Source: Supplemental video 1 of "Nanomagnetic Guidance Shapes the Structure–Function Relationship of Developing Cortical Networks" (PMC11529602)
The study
The authors load dissociated embryonic (E18) rat cortical neurons with magnetic nanoparticles, place the cultures in engineered magnetic field gradients, and test what the resulting low-piconewton forces do to neurite growth and network activity.

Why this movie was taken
It is a live look at individual neurons before and during magnetic field exposure. Neurons received 100 nm amine-functionalised starch-coated magnetic nanoparticles at 1 day in vitro; after 24 h excess particles were washed away and the cells were filmed at 2 days in vitro. Imaging is label-free differential interference contrast (grey), so no colour reports a molecule. Single panel. About 2 h of spontaneous growth are followed by about 3 h with the magnetic field. The printed clock runs from 0 to 301 min, about 1 min per frame. The last frame is labelled "+mag" with an arrow pointing to the lower left, presumably the force direction. The dark spots are not identified by a label. Scale bar 20 µm.

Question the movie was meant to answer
How do the neuron's growth cone and neurites behave without and with the magnetic field, and does the direction of the force matter?

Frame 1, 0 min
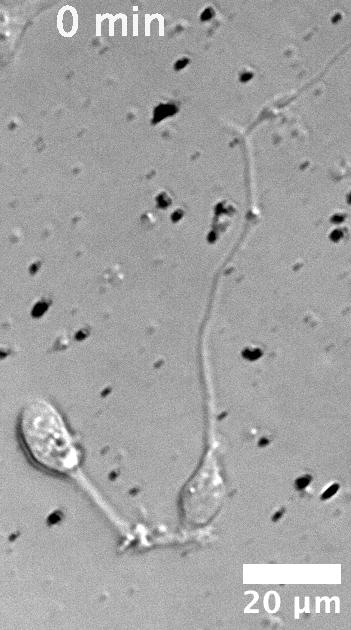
Two embryonic cortical neurons are in the stage, two days after plating, when one neurite usually outgrows the others to become the axon. The neuron beside the scale bar has a tapered soma that sends out a single slender process for roughly 70 µm to a fork, probably its axon. Near the fork a short side twig and a flattened swelling suggest a growth cone or new branch point; the thin fibre continuing out of view could be this neuron's or a neighbour's. The bright bead along the shaft may be a varicosity or carried cargo. The second neuron has a thicker, shorter process ending in a ruffled, spread growth cone that reaches beneath the first soma, where contact is possible but not resolved.

In such neurons, growth cones advance when actin polymerisation and adhesion outpace myosin-driven retrograde flow, and microtubules and membrane then fill in behind. Tension along the neurite can promote extension or, if slack, allow retraction. The experiment asks whether piconewton pulls on particles carried by the cells bias this balance, and whether direction matters.

The field is still off, so this is the baseline. The dark bodies, many lying off the cells, are probably particle aggregates; a still cannot show which particles are internalised.

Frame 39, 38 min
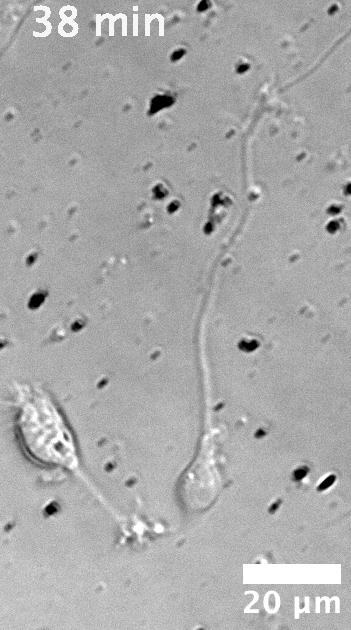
With no field applied, both neurons are already redistributing protrusive activity. The second neuron loses the growth-cone arm reaching beneath its neighbour within about 8 min. A refractile swelling at its neurite base slides about 6 µm outward by 17–18 min, returns, and at 26 min shifts to the soma's flank as the process thins. From about 15 min, fingers and ruffles sprout from the opposite pole. It is probably withdrawing membrane from one neurite while actin assembly starts elsewhere, as often happens when polarity is unsettled; passive stretching could also thin the process.

Along the first neuron's axon, a ruffle travels from mid-shaft at 4–5 min past the bead at about 16 min to the fork by 23 min, where ruffling flares. Its speed, about 2 µm/min, matches the actin waves known to run from soma to growth cone at 2–3 µm/min and feed neurite growth (PMC4805541). The bend at the fork rounds off afterwards, suggesting a released anchor, while the side twig remains as a faint line. The bead is mobile: it moves about 7 µm toward the soma by 10 min, jostles as the ruffle passes, and is slightly beyond its starting place at 38 min. It is therefore cargo or something attached to the moving membrane rather than a fixed varicosity.

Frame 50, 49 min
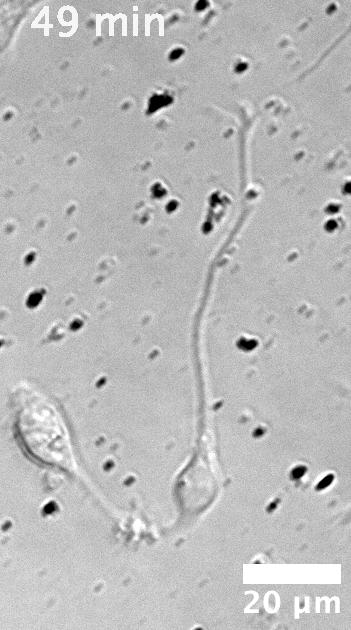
With the field still off, the first neuron's axon pulls its tip back about 5 µm. The tip gathers into a compact knot by 42 min, and over the next few minutes it shortens and swings away from the thin fibre it had met, straightening the bend. Fine, filopodium-like protrusions then show at the tip at 47–49 min; the sideways one lies where the faint old twig was, so it may be that twig in better focus. Probably local adhesions let go and actomyosin tension took up the distal segment while actin assembly continued at the tip. The bead stays in place, so retraction is confined to the segment beyond it. The fibre remains, separated by a gap, so it more likely belongs to a neighbour, though a severed distal process is possible.

The second neuron's far-pole fingers keep remodelling and only look fainter at 48–49 min, when the focal plane drops, so this protrusive activity has probably not ended. A slender bridge from its growth cone to the first soma is visible from 47 min, so the earlier arm may have thinned rather than gone, although focus shifts here too.

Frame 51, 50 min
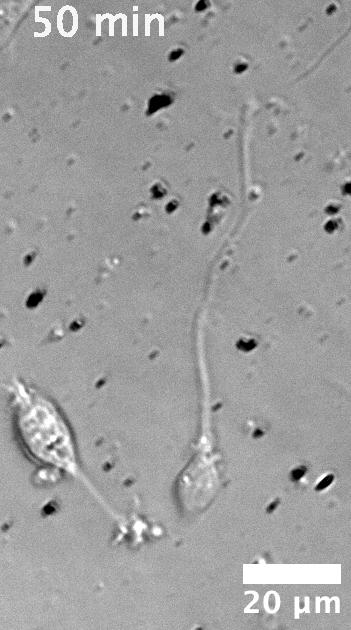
Neither neuron shows a clear advance or retraction in this minute, still without field. The plane of focus has shifted through the whole field, so the apparent changes mainly reveal how high each structure sits. The second neuron's growth cone holds its place at the end of an unchanged slender process, but its ruffles now stand out as compact, bright knobs. Its membrane is probably folded up off the substrate, a growth cone ruffling in place rather than spreading flat.

The bridge to the first soma and the fine protrusions at the axon tip fade together. Both are probably thin and close to the substrate, so their fading does not establish withdrawal. The axon tip and its bead have not moved, so the earlier retraction has paused.

The second neuron's far-pole fingers stand out sharply in this higher plane. They probably sit on the upper surface of the soma, so that pole is still protruding; rapid regrowth within a minute is possible but less likely.

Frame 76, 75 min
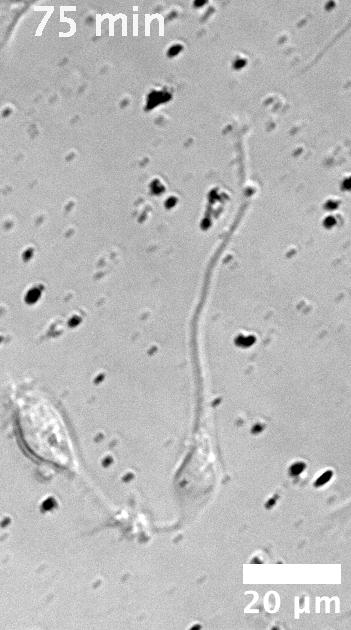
Still without a field, the second neuron keeps its link to the first soma. A thin strand joins its knobbed growth cone to the soma at 62 min, and at 75 min it shows as a clear, bent bridge. Because 75 min lies in a low focal plane like 48–49 min, when a similar bridge was visible, lasting contact or close apposition is supported but strengthening is not established; which cell made the bridge is unresolved.

The first neuron sends another ruffle along its axon, from mid-shaft at 54 min to just below the bead by 62 min and through the distal segment by about 67 min. At 2–2.5 µm/min, it again fits an outward-moving actin wave. The tip nevertheless ends about 5 µm shorter. In hippocampal neurons, tips typically retract while a wave is on its way and grow after it arrives (PMC5372798), so this shortening may be part of the wave's cycle, with contractile tension outweighing adhesion. As the ruffle passes, the bead shifts about 6 µm toward the soma by 65–67 min and is back by about 72 min, so it is probably coupled to the moving membrane or actin.

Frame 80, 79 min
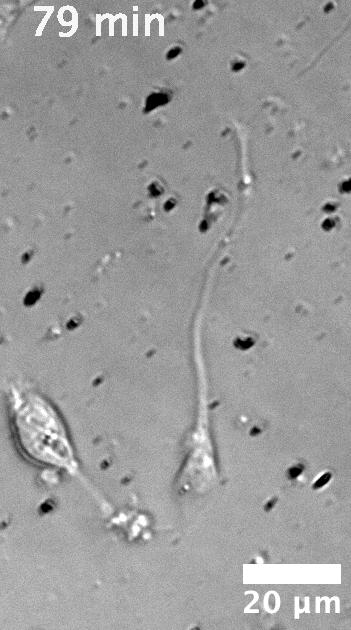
Still without a field, both neurons hold their overall layout, and neither the second neuron's growth cone nor the axon tip makes a clear advance. The plane of focus climbs steadily, bringing the rounded somata and knobbed growth cone into relief while the bridge fades. The bridge is probably still there but lies low, near the substrate, so detachment cannot be inferred.

The higher plane shows granular, refractile contents and dark inclusions in the second soma. These could be endosomes holding particles or ordinary organelles; DIC cannot distinguish them. By 79 min a small swelling sits on this neuron's process just behind the growth cone, perhaps cytoplasm or membrane accumulating there, but it is clear in only one frame.

The first neuron's bead appears roughly 2 µm nearer the tip, continuing its shift back outward, though focus changes its shape. A smaller bump persists along the axon below it from about 77 min, possibly a varicosity or a new ruffle, but its travel is not established.

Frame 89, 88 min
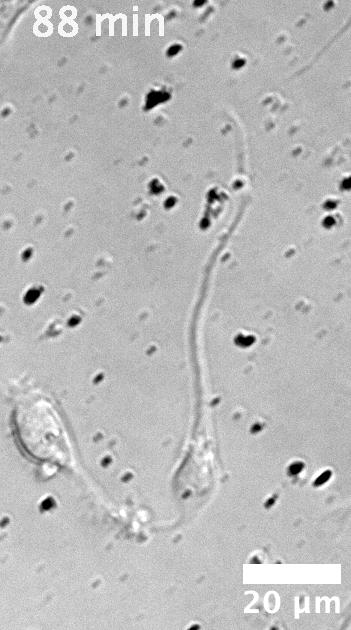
Still without a field, the second neuron spreads new membrane along its process just behind the growth cone, on the side away from its neighbour. The small swelling near the growth cone gives way to a side ruffle by about 85 min and a thin, triangular veil by 86 min. This looks like local actin assembly driving a lamellipodium from the neurite shaft, although the growth cone itself gains little ground. Fingers at the opposite pole also flare around 82 min, so protrusion remains active at both ends. The bridge reappears at the lower focal plane and curves under the first soma, supporting persistent contact or close apposition.

On the first neuron, the bead shifts 1–2 µm to one side of the axon at 86–88 min and turns dark as focus drops. It may therefore be an attached particle aggregate rather than a varicosity. The axon tip seems to bend and reach a few micrometres further, but the focus change leaves true growth uncertain.

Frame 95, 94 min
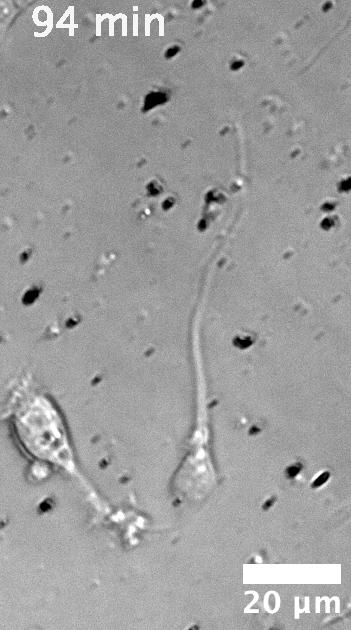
Without a field, the second neuron keeps rebuilding membrane at the same site behind its growth cone, rather than advancing. A ridge thickens on the process by 89 min, a side veil flares from it at 90 min, thins at 91 min, and folds outward again by 93 min. Because these folds stay put and recur every two or three minutes, they look like repeated local actin assembly and retraction, perhaps a branch attempt, rather than a wave travelling into the growth cone. A short, thin spike on the neighbour's side stays unchanged throughout. The growth cone's knobs rearrange with little net gain, and the far-pole fingers keep remodelling. The bridge persists but dims as focus rises.

The first neuron's axon tip no longer shows the curved extension of 88 min and ends about 3–4 µm shorter from 90 min, so that reach was either not maintained or has left focus. The bead stays in place but brightens again, so its earlier darkness is weak evidence for a particle aggregate.

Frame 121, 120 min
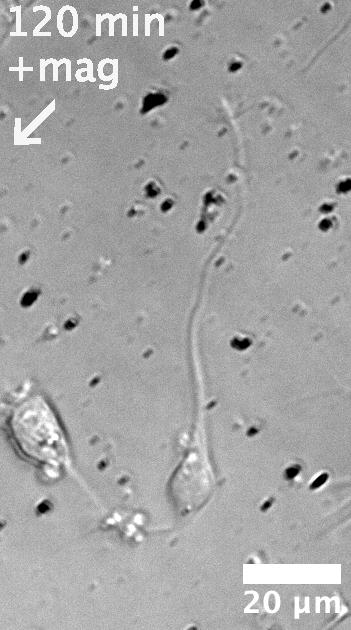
The field switches on only at the end of this interval, so nearly everything here is still baseline, including a turn by the first neuron's axon tip. The tip forks and frays from about 104 min, fans out at 112–115 min and throws a long veil to the arrow's side at 117 min, which is gone within two minutes. By 120 min the tip is a slimmer, bent process about 6 µm beyond its 94 min end, with a thin twig on the opposite side. Actin-driven protrusions probably sampled several directions and one became stabilised. Because this reach and turn preceded the field, later bending that way cannot automatically be credited to force.

The second neuron clears most of the membrane folds behind its growth cone by about 104–106 min, leaving a slender shaft; they probably merged into the cone, making a branch attempt unsuccessful. Its cone stays knobbed and stationary, while the bridge persists. A bleb-like swelling, intermittently clear from 98 min, sits beside the first neuron's axon base. A dark, particle-like body on the first soma's flank, visible earlier, finishes sliding to the soma's base by 112 min; cells therefore carry such bodies several micrometres with no field.

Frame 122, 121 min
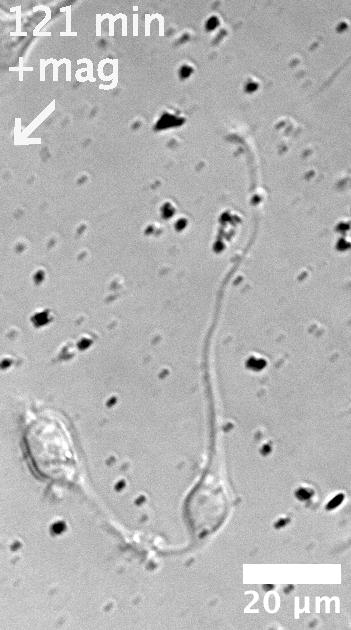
In its first minute under the labelled field, the first neuron keeps its axon shaft and soma in place while the growing tip hooks sharply sideways. Relative to nearby particles, the visible end lies about 3 µm to the side and 4 µm back toward the soma, so it bends along the arrow's direction rather than clearly elongating. A pull could do this, but the tip was already leaning that way. Actin-driven reorientation, or a tip rising out of the lowered focal plane, also fits. The twig on the opposite side is no longer visible, so it may have been withdrawn.

The bead ends about 1–2 µm away from the arrow's side, back in line with the axon, so it gives no sign of being dragged by the field.

Cells and particles move together, which indicates a stage shift rather than magnetic dragging. The second neuron's cone and bridge persist, their apparent thickening probably due to focus.

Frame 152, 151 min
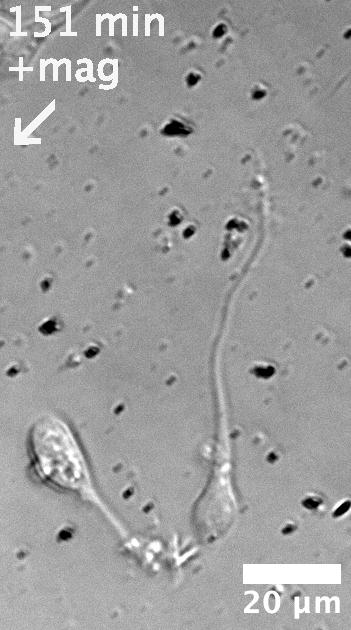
Half an hour into the field, neither neuron is clearly growing or turning along the arrow. The second neuron turns its quiet growth cone into an active front. Ruffles and short spikes line its shaft from about 126 to 142 min, fingers sprout from the cone at 144–146 min, and by 151 min they form a stubby fan toward the first soma in place of the smooth bridge, which was intact through 145 min. Actin assembly has probably remodelled the bridge, though a thin remnant may lie below the rising focus. Its far pole smooths at the same time, suggesting a shift of protrusion toward the neurite end.

The first neuron's bead moves about 6 µm toward the tip between 131 and 135 min, then stays there. That opposes the arrow's component along the axon, so cell-driven transport or membrane movement is the likelier cause. A ruffle leaves the proximal shaft at about 132 min, passes mid-shaft by 141 min and is around the bend by 145–150 min, roughly 2 µm/min, as fast as before the field. The tip's hook thins and mostly disappears by 151 min while this wave is on its way, so the bend toward the arrow was not sustained; retraction ahead of an arriving wave is also typical in other neurons (PMC5372798).

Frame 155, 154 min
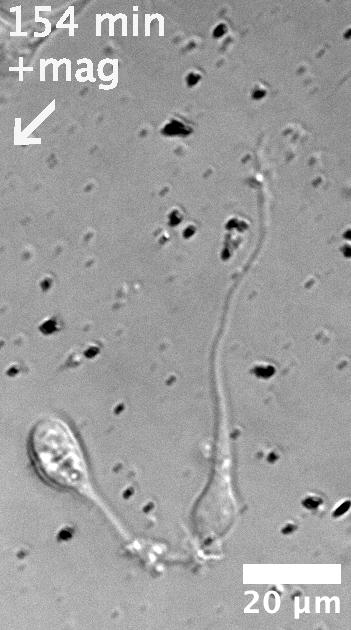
The second neuron pushes the front of its growth cone back to its neighbour, moving away from the arrow's sideways component. Its separated spikes become a fan of stubby fingers at 152 min and meet the underside of the first soma by 153 min. By 154 min they form a compact hub beneath it, with fingers reaching past. The front shifts about 4–5 µm in 3 min while the cone's knobs stay put, and a thin strand stretches between them. This speed suggests actin-driven protrusion, with a filopodium or veil spanning the gap. Contact between these cells also formed without the field, so the force need not have caused this advance, and it evidently does not prevent growth against it.

The first neuron's axon tip throws out a brief side finger near the bead at 153 min, which is gone a minute later. A faint filament beyond the bead reaches perhaps 2–3 µm farther by 154 min, but net growth is uncertain. The bead and shaft hold their place.

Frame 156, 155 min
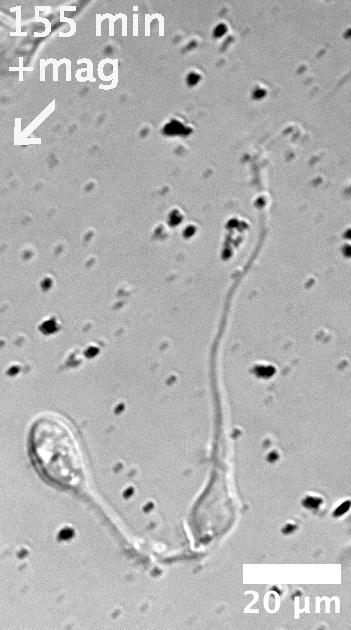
The second neuron consolidates its renewed contact: by 155 min, the thin strand from its growth cone to the hub beneath the first soma is a broader, continuous bridge. The finger reaching past the hub is no longer distinct, while the faint strand along the first soma's near flank becomes a sharp ridge about 6 µm long. Membrane and cytoplasm are probably filling the strand while the front explores up its neighbour's side, although the ridge could be the first neuron's own edge folding. The focal plane has changed, exaggerating the thickening and probably softening the cone's knobs.

On the first neuron, the bead jumps about 4–5 µm toward the soma in this minute, undoing most of its earlier outward move. It was also dark and ringed at the outer place two minutes before, so this is one body moving rather than a second one coming into focus. The jump coincides with the ruffle's arrival at the end of the axon, so recoil of the membrane or actin it rides on is likely; retrograde transport or a pull along the arrow could add to it, but a steady pull would not act so abruptly. The axon tip looks frayed, with short side projections, probably filopodia raised as the wave arrives rather than a sustained turn.

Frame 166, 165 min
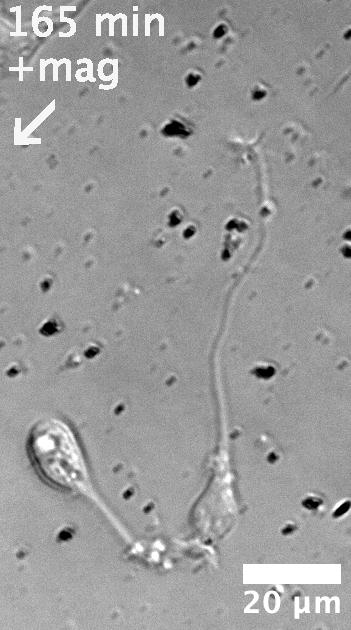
With the field on, both neurons keep their protrusive ends working, and neither commits to the arrow's direction. The first neuron rebuilds a small growth cone just after the outward wave reaches its tip, fitting delivery of actin and membrane. The frayed tip opens into a fork at 156–157 min, and at 157–158 min its longest arm, several micrometres long, points away from the arrow. A spiky crown follows by 160 min and a T by 165 min, with the longer arm now on the arrow's side. Filopodia thus form both ways with little net advance, and the final bias repeats a lean seen before the field.

The second neuron's flank ridge is gone by 156–157 min, so it was a transient fold rather than steady exploration. Fingers beneath the first soma fan out at 162 min, lengthen and cross at 163 min, then gather into a ruffled clump, while the bridge behind them fades, partly through focus.

The first neuron's bead stays about 6 µm nearer the soma than at 154 min across several focal planes, so its jump was lasting. It has not crept farther, which argues against a steady pull along the axon. Knobbly folds build at the axon base from 158 min, perhaps a starting wave or blebbing.

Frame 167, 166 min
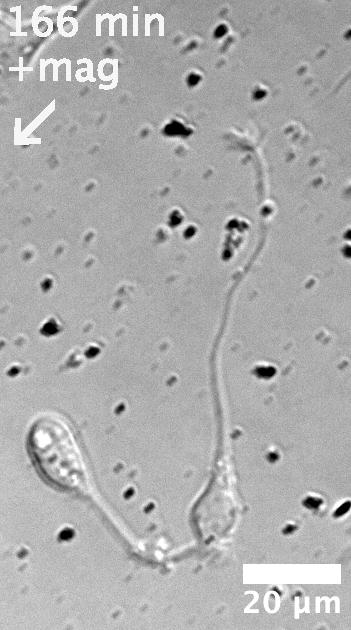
The second neuron's link to its neighbour proves to be intact. A smooth, continuous bar about 6–7 µm long now joins its growth cone to the base of the first soma, so the fading I described at 165 min was mostly a focus effect. The focal plane has shifted again, and the bar's return in one minute is more likely a low-lying bridge coming into view than one newly built. The crossed, ruffled fingers beneath the first soma are no longer distinct. They may have folded back or simply sit higher, as the knobs at the cone and folds at the axon base also soften.

The first neuron's axon tip changes from a T to a short, frayed fan on the arrow's side, and the opposite arm is no longer visible. Retraction of that filopodium would leave the existing lean dominant, but the fan gains little length, so force-guided growth is not shown. The bead and shaft stay put.

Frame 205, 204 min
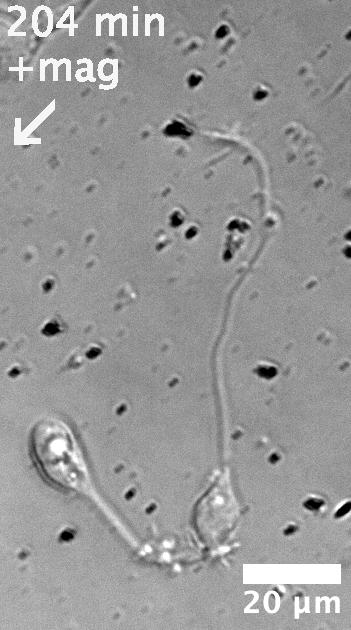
With the field on, the first neuron's axon tip reaches repeatedly toward the arrow's side without keeping what it gains. It throws long fingers or veils that way at 174–175, 189 and 204 min, and falls back to a frayed tip near the bend between them. The 204 min reach ends about 6 µm beyond the 166 min tip, nearly touching a dark aggregate, but neither it nor the firm finger pointing along the arrow was there a minute before. Fast actin assembly in a veil or filopodium fits better than growth of the axon itself. This exploration is strongly one-sided, which fits force bias, but it also fits the lean and the similar 117 min reach seen before the field.

The bead steps about 4 µm toward the soma at 181–184 min, then is drawn farther in as a small ruffle passes at 192–196 min. It swings to the arrow's side at 197–199 min and is back within about 2 µm of its 166 min place by 204 min, so a steady magnetic drag is unlikely.

The second neuron's fingers keep remodelling beneath its neighbour and stretch past it by 204 min, against the arrow's sideways component, while its knobbed growth cone stays put. A refractile body on its soma slides to the far pole, bulges out there at 183–186 min and moves back, like a travelling bleb or ruffle.

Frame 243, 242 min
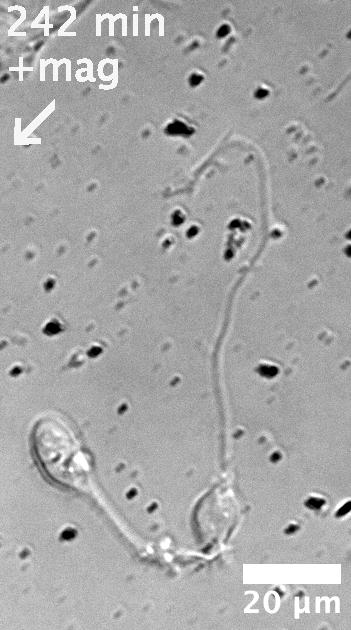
With the field on, the first neuron's axon builds a lasting arm along the arrow, the clearest alignment so far. The sideways finger that neared the aggregate at 204 min is gone a minute later. Fingers then probe toward the arrow, gather into a compact ruffled tip at 223 min and fork soma-ward by 229 min. From about 215 min a smooth shaft lies behind these fingers and does not collapse between protrusions, unlike the earlier reaches. By 242 min the shaft extends about 14 µm past the bend, with a finer finger reaching to about 18 µm. Actin-led protrusions have probably been stabilised and filled by microtubules. The tip builds this arm away from the aggregate, so anchoring there does not explain it. Force bias fits, but so does the earlier lean, and the bead lies on the axon's side away from the arrow.

On the second neuron, the refractile body on the soma moves across to the flank facing its neighbour, protrudes there from about 220 min and nears the neurite base by 242 min. It probably is a bleb or ruffle migrating round the soma. The growth cone stays put and its bridge persists while the fingers remodel.

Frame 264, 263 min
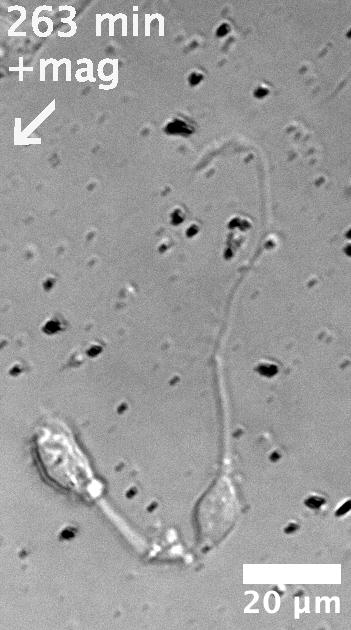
With the field still on, the first neuron's axon first extends its arm along the arrow, then gives that gain back. Its tip ruffles beside the aggregate at 246 min, and at 248–251 min the arm reaches its greatest length, about 19 µm past the bend. It then falls back about 5 µm, so that by 263 min the smooth shaft ends about where it did near 240 min, without the long terminal fingers. The fingers come and go from minute to minute, a reach still visible at 262 min being absent at 263 min. Retrograde flow and contractility probably outpaced adhesion at the tip while the consolidated shaft held its alignment; focus may hide a thin tip.

The second neuron's reach beneath its neighbour thins by 256 min and seems to end just short of that soma at 260–263 min, though a low-lying strand may be out of focus. Its refractile body reaches the neurite neck by about 258 min, where it had also sat at the start, before any field. The neurite looks thicker while the body is there, and spikes return at the far pole. A mobile bleb or ruffle fits best; cytoplasm squeezed forward by actomyosin is possible.

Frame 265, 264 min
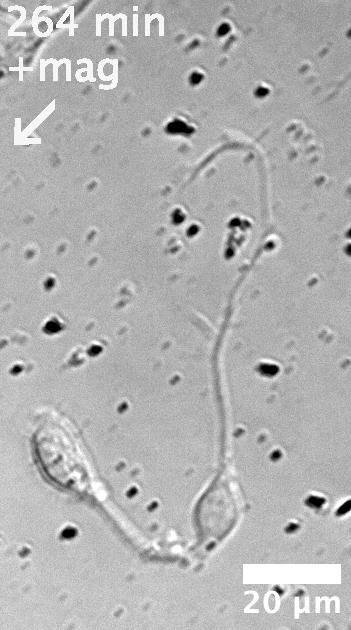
With the field still on, the first neuron shows a thin side filopodium at mid-axon, about 6 µm long and not visible a minute earlier. Actin bundles probably pushed it from the shaft. Earlier outward waves began with similar tufts at this level, so it may be the front of another wave rather than the start of a collateral branch. It leans to the arrow's side but points away from the soma, so it does not follow the force. The focal plane has dropped, so it may have formed earlier, close to the substrate.

The axon tip now reaches about 4–5 µm farther along the arrow than at 263 min. A fresh finger or a low-lying tip coming into focus is likelier than growth of the shaft, whose bend and course are unchanged. The bead nearly holds its place.

On the second neuron, the front again approaches or touches the base of the first soma, so it had probably not detached. The round body at the neurite neck becomes elongated against the shaft. It may be flattening onto the neurite, although focus also softens it.

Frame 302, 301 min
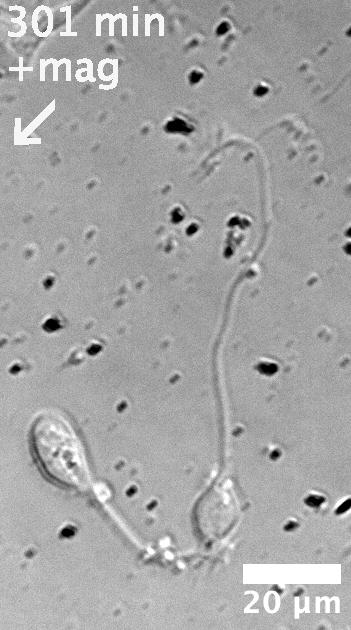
With the field on to the end, the first neuron's axon loses and rebuilds its arrow-directed arm as another outward wave passes. The mid-axon filopodium is gone within a minute, and tufts of ruffles climb the shaft from there, past the bead at 268–272 min and up the distal segment by 275–278 min, reaching the bend at 279–281 min at about 2.5 µm/min. The arm, held since about 215 min, collapses at 278–281 min as the wave arrives. The tip flares, then regrows along the same direction, forked by 289 min and splayed near the aggregate at 295 min. At 301 min it is again about 14 µm past the bend, with a frayed end and a faint thread pointing away from the arrow. Return to the same direction fits a lasting bias, whether from force, from adhesion left along the old path or from the axon's own lean.

The bead moves about 6 µm toward the soma by 282 min, mostly as the wave passes it, then stops. Wave-linked displacement, retrograde transport or magnetic pull could contribute.

The second neuron's refractile body travels about 6 µm outward along the neurite by 289 min, hanging off one side and then the other, and returns by 301 min without moving the soma. It made the same excursion in the first 35 min without the field, so force is not needed. A mobile bleb or ruffle fits better than bulk cytoplasmic flow. Fingers still fan beneath its neighbour.

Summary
Neurons lengthen a neurite when actin protrusion and adhesion outpace retrograde flow and contractile tension, and retract it when they do not. Neither neuron settled that balance. Four clear ruffling waves ran outward along the first neuron's axon, two before the field (0–23, 52–67 min) and two during it (132–155, 265–281 min), all at about 2–2.6 µm/min; a smaller ruffle passed at 192–196 min. The tip shortened during the last three and flared or regrew afterwards, as described for actin waves in other neurons (PMC5372798, PMC4805541). Without field, the axon also parted from a thin fibre (42–49 min) and leaned to the arrow's side (116–120 min).

With the field on, brief one-sided reaches (175, 189, 204 min) gave way to a lasting arm along the arrow from about 215 min, longest at about 248 min. It collapsed at 278–281 min and regrew the same way by 290 min. The second neuron kept probing its neighbour from a nearly stationary, knobbed growth cone.

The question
The movie answers this partly. Before the field, the tip retracted, explored and briefly reached sideways (49, 117 min), but built no lasting arm. During it, the tip stopped pursuing its outward course, held an arm along the arrow for about an hour and rebuilt it after collapse (215–278, 290–301 min). That supports a possible directional bias at the tip, without steady elongation. Against a strong pull, the axon shaft did not shift, a long arm pointed away from the arrow at 157–158 min, and the second neuron protruded against its sideways component (154, 204 min). With one force direction, two cells, a pre-existing lean and no field-only or unloaded control, whether direction matters remains unproven.

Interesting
1. The axon bead ends about 13 µm nearer the soma at 301 than at 166 min. It also moved 6–7 µm toward the soma without the field (0–10, 60–66 min) and 6 µm against the arrow during it (131–135 min), and several shifts coincided with passing ruffles. It is probably coupled to wave-driven membrane or actin, with any magnetic pull secondary. I am confident of the movements, not of its identity. Fluorescent particles, field reversal and actin inhibition would test this.

2. Wave speed was the same before and during the field, so the actin-wave machinery appears to tolerate this force. Confidence is good for speed in this one axon, low for frequency. LifeAct imaging across field on/off cycles would test it.

3. A refractile body moved from the second neuron's neurite neck to its soma flank, round the soma and back, making the same roughly 6 µm excursion along the neurite before (0–35 min) and during the field (250–301 min). It resembles a travelling bleb or ruffle and needs no force. Confidence is good in the movement, moderate that it is one body, low in the mechanism. Membrane and myosin II markers with blebbistatin would distinguish these.

